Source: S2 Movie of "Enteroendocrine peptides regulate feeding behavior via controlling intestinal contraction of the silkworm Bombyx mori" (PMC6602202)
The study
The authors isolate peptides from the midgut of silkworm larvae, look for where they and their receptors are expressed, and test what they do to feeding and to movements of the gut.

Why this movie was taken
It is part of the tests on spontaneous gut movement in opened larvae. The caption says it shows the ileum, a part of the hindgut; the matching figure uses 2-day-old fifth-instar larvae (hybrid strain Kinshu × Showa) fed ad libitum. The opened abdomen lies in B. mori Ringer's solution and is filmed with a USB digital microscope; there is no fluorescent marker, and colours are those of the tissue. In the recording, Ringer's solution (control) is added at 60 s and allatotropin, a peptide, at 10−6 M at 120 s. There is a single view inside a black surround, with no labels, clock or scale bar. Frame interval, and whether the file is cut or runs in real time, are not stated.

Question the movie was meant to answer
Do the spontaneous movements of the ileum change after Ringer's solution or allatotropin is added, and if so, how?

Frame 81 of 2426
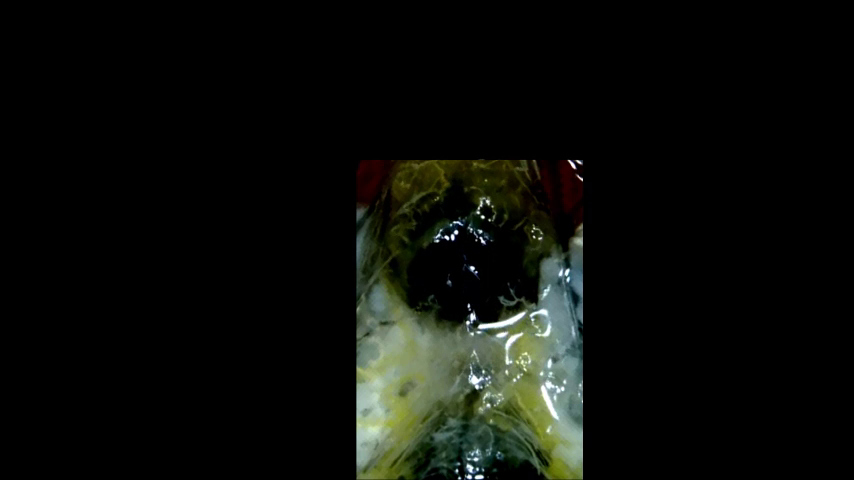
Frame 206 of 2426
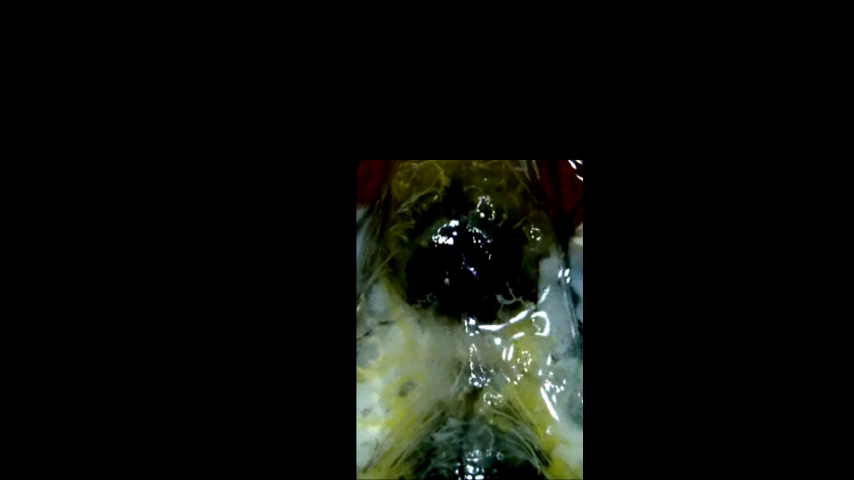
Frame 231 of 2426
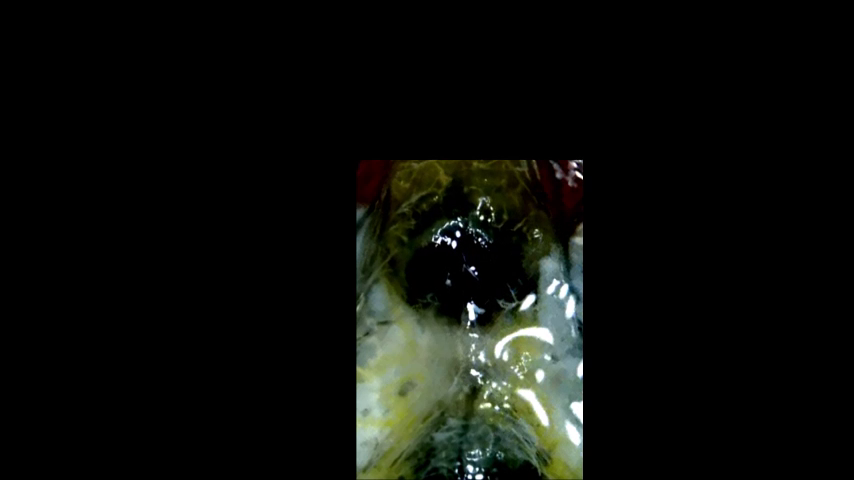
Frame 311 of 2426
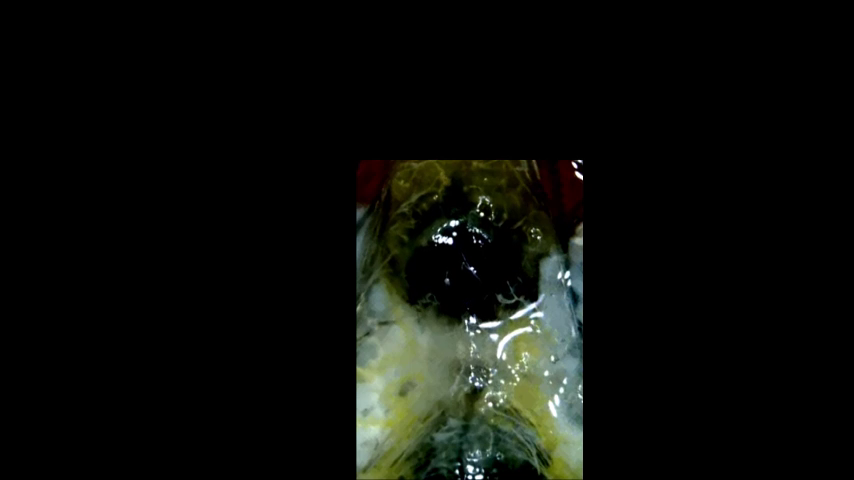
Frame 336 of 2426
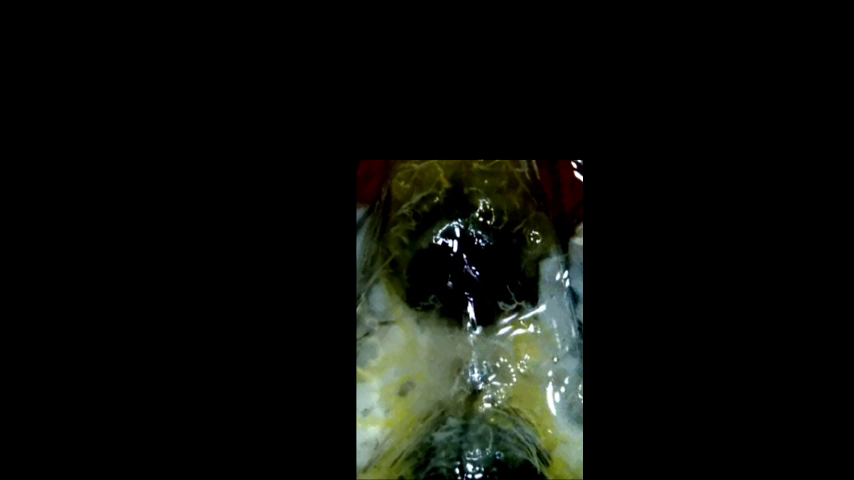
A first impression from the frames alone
The rhythm switches from 2:1 alternation to slower, uniformly full beats. Notes and frames: after the first fluid pulse the yellowish flank contracts about every 53 frames, but only every second beat reaches the opposite flank (full near 456, 556, 661 and 766). From about 766 every beat is full and comes about every 80 frames. In the kymograph the sac-edge glints widen their spacing near this point, while the glints lower on the funnel change from every second beat to every beat. No fluid arrives then. Inference: a flank pacemaker fires faster than the opposite muscle or its conduction path can recover, so slowing it restores 1:1 spread. Alternation of this kind is known in cardiac muscle; I do not know of a description in caterpillar ileum. If real, a slower pacemaker can give more whole-gut beats, so a simple contraction count would mislead. The change looks more like a step than a gradual slowing, so a jump between two rhythmic states is also possible.

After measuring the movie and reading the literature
Caterpillar hindgut skips alternate beats on one side
In one opened silkworm larva, one side of the hindgut beat about every 52 frames while the other side answered only every second beat, until the rhythm slowed in one step to about 80 frames and both sides then moved together on every beat.

What would settle the cause, pacing or electrical or calcium recording on both flanks, cannot be done from a movie. The pattern below is seen; its mechanism is inferred, in one animal.

The ileum of this opened larva does not always contract as one ring. Trackers on tracheae and tissue edges show the image-right flank beating every 51.8 ± 1.7 frames. Of 12 right beats from 169 to 746, the left flank followed 6 by about 6 px and barely moved on the other 6, in strict alternation. Two left trackers agree in 29 of 29 beats across a range of cut-offs; crops and kymographs show the same. Between 746 and 828 the interval jumps in one beat to about 80 frames, and 16 of 16 beats then reach the left, one weakly on one tracker. No fluid arrived. The first dropped beat precedes the Ringer's pulse, so the fluid did not start the pattern.

The right leads in 24 of 24 full beats, so spread from right to left is the simple reading. By time since the last full beat, 6 of 6 fail at 50-57 frames and 23 of 23 succeed at 62.6 or more. Much of that is implied by the alternation itself; the independent support is one early pair of beats and a single switch. Measured from left onset, the gap is only about 3-5 frames.

Several results go against a simple recovery limit. The left lags more, and more variably, in the slow phase (11.9 against about 7.5 frames). Dropped beats are smaller on the right as well. A beat after allatotropin fails despite a long interval, though it was small. Weakly coupled oscillators or a programme switch remain open. Reverse cause, full beats slowing the rhythm, finds no support (about five intervals each way, p=0.66).

The passages read in the paper report counts per minute only, and Fig 5 draws its line on or near the midline. Applying a half-amplitude cut to my midline trace, it counts 5 of 10 right beats in the fast phase after the Ringer's pulse and 15 of 16 in the slow phase. A midline count would thus see beats grow more frequent at the step while a right-flank count sees them grow rarer. This imitates the authors' rule; it is not their data, and it does not overturn the allatotropin result.

Wave drop-out at frequency steps is known in mouse intestine, and 2:1 block is established knowledge for heart. No insect-gut case turned up in ten limited searches. The pharynx movie, another organ, shows no alternation. I rate it a new case of a known kind.

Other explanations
1. Two weakly coupled oscillators (fast right, slow left) locked 2:1 then 1:1: about 30%. For: the abrupt step and the longer, variable late lag. Against: no independent left beat seen; left follows right in 24 of 24 full beats. Untested: isolating the left.

2. A switch of motor programme (nervous or pacemaker state) that sets both period and extent: about 15%. For: change in one beat; right amplitude alternates too, so dropped beats may start weaker. Against: strict every-second-beat drop-out at steady right intervals is not explained by it.

3. Full beats lengthen the next interval (reverse cause). Tested within the 2:1 run: intervals after full beats (n=5) and after dropped beats average 51.8 and, without the pulse beat, 51.7 (n=5); p=0.66 with the pulse beat included (n=6). Not supported; the sample is small and the test covers the fast phase only.

4. Passive pull or slack tissue hiding a weak left contraction: about 5%. Right motion falls by a third on dropped beats but left motion from about 6 to about 0.1 px, so simple proportional pull does not fit; a threshold in slack tissue cannot be excluded.

5. Glint, sampling or splice artefact: less than 1%.

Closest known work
NEAREST OPENED: PMC7494877, mouse small intestine. Where coupling is low, frequency steps occur, every few waves terminates, and amplitude is modulated there. Same kind: a faster region sends waves that do not all enter a slower one. Different: mammal, along the gut length. Left as new: strict 2:1 between two flanks of one insect gut ring, and a one-beat change to 1:1 at a slower rate, in one animal.

PMC4740389 (opened): model and mouse data; weaker coupling gives steps and dropped waves. Same differences.

PMC12173514 (opened): crayfish hindgut video; gut regions can differ in frequency, and denervation lowers synchrony. No 2:1 drop-out in the passages read.

PMC6602202 (source, passages and Fig 5): same tissue, counts only.

PMC4935945 (abstract only): cardiac alternans instability and Wenckebach block, a model; same kind of dynamics, different tissue.

PMC3390896, PMC3011914, PMC7235380 (abstracts only): insect hindgut contraction assays; no alternation stated there.

Ten searches found no insect gut case, but they cover titles and abstracts of open papers only; older insect physiology is poorly covered.

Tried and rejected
Full beats lengthening the next interval: no difference found. Gradual slowing into the step: no significant trend before it. Peak-time intervals suggested long-short pairing, which was not seen with half-rise onsets. Dense optical flow was corrupted by glints below y=320, and its fixed windows underrate the lagging left; not used for numbers. Full-array tracking ran out of memory and was redone. The automatic onset at the second pulse (2110) is corrupted by fluid; raw traces were read instead. A sharp threshold value was dropped, since it shifts with the choice of clock and rests on one beat.

